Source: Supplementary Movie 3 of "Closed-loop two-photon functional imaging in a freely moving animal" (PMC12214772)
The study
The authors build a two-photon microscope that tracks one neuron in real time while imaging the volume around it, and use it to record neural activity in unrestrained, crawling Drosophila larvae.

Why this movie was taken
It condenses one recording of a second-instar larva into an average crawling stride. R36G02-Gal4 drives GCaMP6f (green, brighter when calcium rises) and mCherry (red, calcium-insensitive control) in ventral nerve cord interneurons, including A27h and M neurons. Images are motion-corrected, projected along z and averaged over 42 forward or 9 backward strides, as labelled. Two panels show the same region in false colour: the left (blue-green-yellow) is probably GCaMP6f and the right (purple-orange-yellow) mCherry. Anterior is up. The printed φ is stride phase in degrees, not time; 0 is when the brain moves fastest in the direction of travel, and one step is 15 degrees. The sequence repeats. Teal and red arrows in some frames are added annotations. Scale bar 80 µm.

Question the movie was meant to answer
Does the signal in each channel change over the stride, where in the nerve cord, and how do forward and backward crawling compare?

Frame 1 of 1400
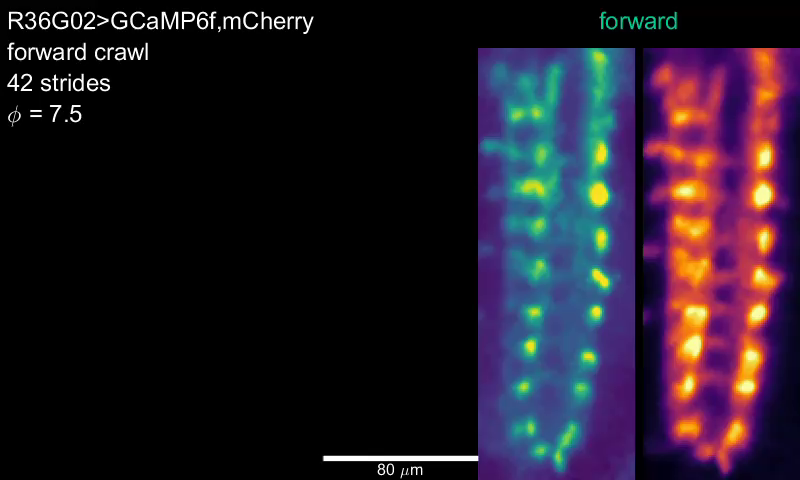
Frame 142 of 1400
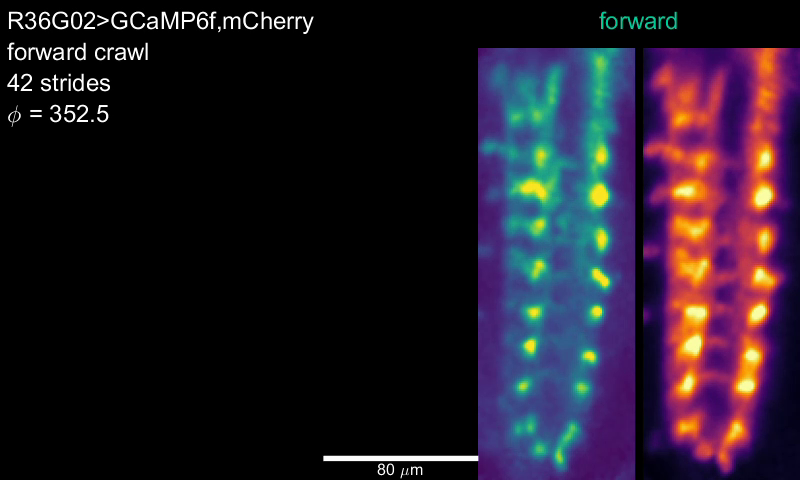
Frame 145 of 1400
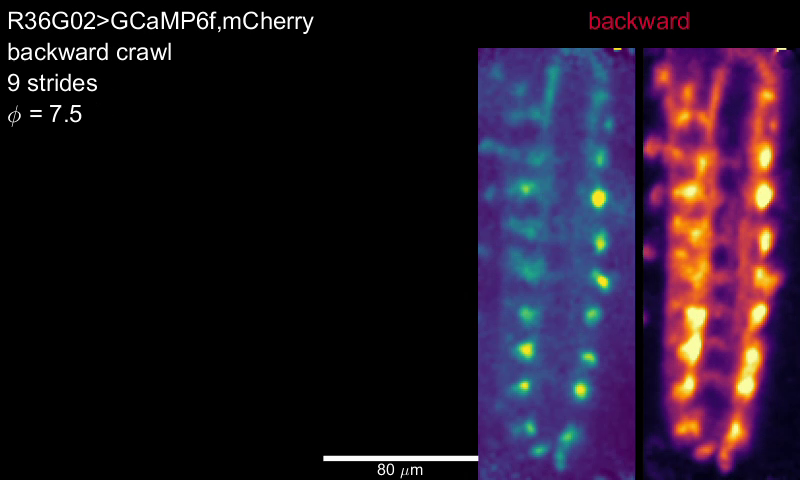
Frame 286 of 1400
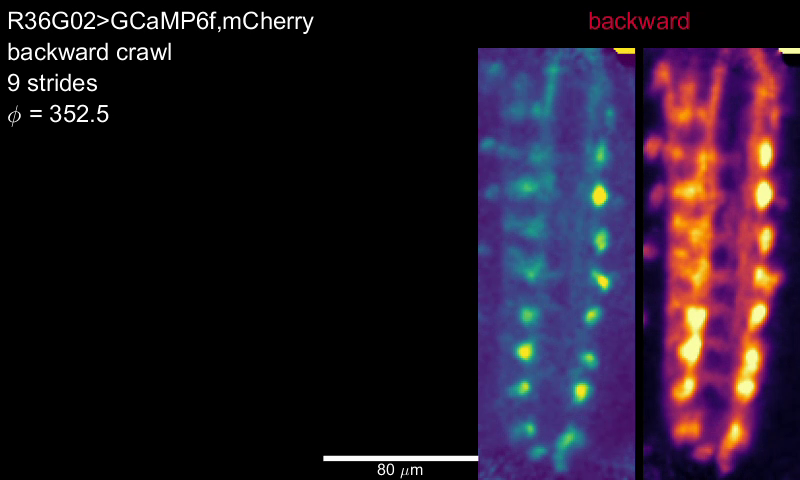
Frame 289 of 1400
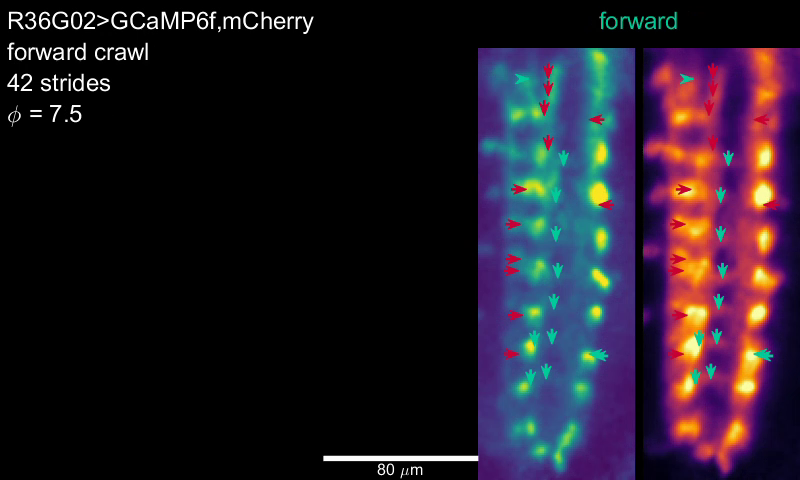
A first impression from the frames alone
Direction is mapped within each segment: midline crossings for forward, outer cluster parts for backward, inner parts shared. Seen: forward strides light a ladder of midline crossings and the inner parts of clusters (φ 112.5-262.5°). Backward strides light broad outer parts of the clusters (φ 127.5-292.5°), while posterior crossings stay dim beside them. mCherry is similar in both. Established: A27h is reported active in forward crawling only. Inference: separate cells share a segment, probably A27h for crossings and M neurons for outer parts. Inner parts responding in both directions could instead be a shared cell type or optical blending. The added arrows suggest the authors recognised the two site sets; the graded three-part layout goes further.

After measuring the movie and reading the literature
Forward and backward crawling light different neuron parts
In one crawling fly larva, fibres crossing the midline of the nerve cord light up mainly in forward strides and neighbouring outer clusters on one side light more strongly in backward strides, a split the authors already report; the outer clusters also respond in forward strides, and a separate shared inner zone is not established.

What could not be tested comes first. No movie here separates the cell types, no second GCaMP larva with this driver is available, the GFP control has no backward strides, and everything is projected along depth. All counts are five segments of one animal.

In that animal the fibres crossing the midline prefer forward strides in 5 of 5 segments (mean amplitude 59.6 forward, 7.6 backward), and the left outer clusters prefer backward strides in 5 of 5, one of them marginally (53.4 against 26.4). Single strides of the same recording agree, and mCherry changes only 4-12% at the forward crossings. Neither site is exclusive. Crossings keep a weak backward signal, above their median at 54 of 55 outer-site peaks.

The three-part layout is partly right at best. Outer parts also rise in forward strides. That response survives regression of local red and background signal in 3 of 5 segments, where the outer site is above its median at 124 of 126 crossing peaks; it is weaker in a fourth and mostly motion-like in the most posterior. Inner parts are near balance in 3 of 5 segments and forward-biased in the other two. On the right side the layout is unclear.

The favoured explanation is the authors' own: A27h, the only one known to cross the midline, and M/A19f, whose bodies touch A27h bodies, are seen together. Projection mixing would then make a zone that looks shared. A direct test supports mixing in 3 of 5 segments; in the two posterior ones it fails for the backward trace (R2 0.29 and 0.35). The smooth average profile also hides a forward dip between crossing and cluster in 3 of 5 segments, so blur from the crossing alone is not enough; A27h bodies inside the cluster could fill it. Mechanism and identity remain inferred, as a referee noted.

Motion is not negligible: mCherry changes 38-54% at the two posterior outer sites in backward strides, and Fig. S2 shows lateral red dips in backward strides.

The split is already in the source paper. The text calls forward medial and backward lateral, Fig. 3b maps and fuses both, and the arrows mark the most biased sites. The nearest other paper opened, Fushiki 2016, reports A27h active only in forward waves. What remains is a small caution: the phrase 'inactive during forward crawling' sits uneasily with a forward signal at the backward-preferring sites, which could be M or neighbouring A27h. Separate driver lines or unprojected volumes would decide.

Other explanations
1. Motion, roll or depth artefact: 0.07 for the main contrast. For: outer mCherry changes 38-54% in the two posterior segments and red follows the crossing at r 0.74 in the most posterior; Fig. S2b,f shows lateral red amplitude and dips in backward strides. Against: mCherry at forward crossings 4-12%, at outer sites of three segments 6-23%; no wave order in the red phase map.
2. M/A19f itself active in both directions, stronger backward: 0.3, not exclusive. For: outer forward signal survives red and background regression in 3 of 5 segments; the review file cites a preprint with A19f active in both fictive directions. Lag behind the crossing was 29, 26, 18, -76 and 3 degrees, so lag gives no consistent support. Against: A27h bodies in the cluster would look the same.
3. One cell type whose neurites and bodies respond oppositely: 0.05. Raised and rejected by the authors from earlier A27h body recordings.
4. A third labelled type such as A03g: 0.1. Its bodies are said to lie outside the imaged plane; its neurites are untested.
5. A separate shared inner cell type: 0.1. For: mixing fails for the inner backward trace in 2 of 5 segments. Against: those two are forward-biased, not shared.

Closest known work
PMC12214772 (opened; source): same data, same medial/lateral split, same A27h/M reading. Left over: a count of the outer sites' forward response, and the inner sites' index.
PMC4829418, Fushiki 2016 (opened at passages): nearest other paper; A27h active only in forward fictive waves, same driver; isolated cord, no within-segment map in the passages read.
PMC10303936, 2023 (opened at passages): three A27h cells in crawling larvae fire in posterior-to-anterior order in forward crawling; cites earlier work that A27h prefers forward.
PMC6572865 (abstract only): two other segmental interneuron pairs differ between forward and backward.
Zeng 2021 and the Jonaitis 2024 preprint were not found in the searches; known only through the source paper and review file.

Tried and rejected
Smooth cross-fade as proof of blending: dropped, because it appears in the average but not in every segment.
Linear mixing test: passes in 3 of 5 segments, fails for the backward trace in 2.
Lag as a test of M against A27h: inconsistent (29, 26, 18, -76, 3 degrees) and confounded by site position; Movie 1 is sampled every 0.47 s as decoded.
Inner site following the outer site in backward bouts: r 0.84, 0.64, 0.70 in three segments, only 0.16 and 0.30 in the two posterior.
Depth panel of Movie 1: merges all segments and the ascending process, so it cannot separate cell types.
Saturation and colour-map error: negligible.
Not possible here: single-cell-type drivers, unprojected volumes, an independent GCaMP larva, a backward GFP control.

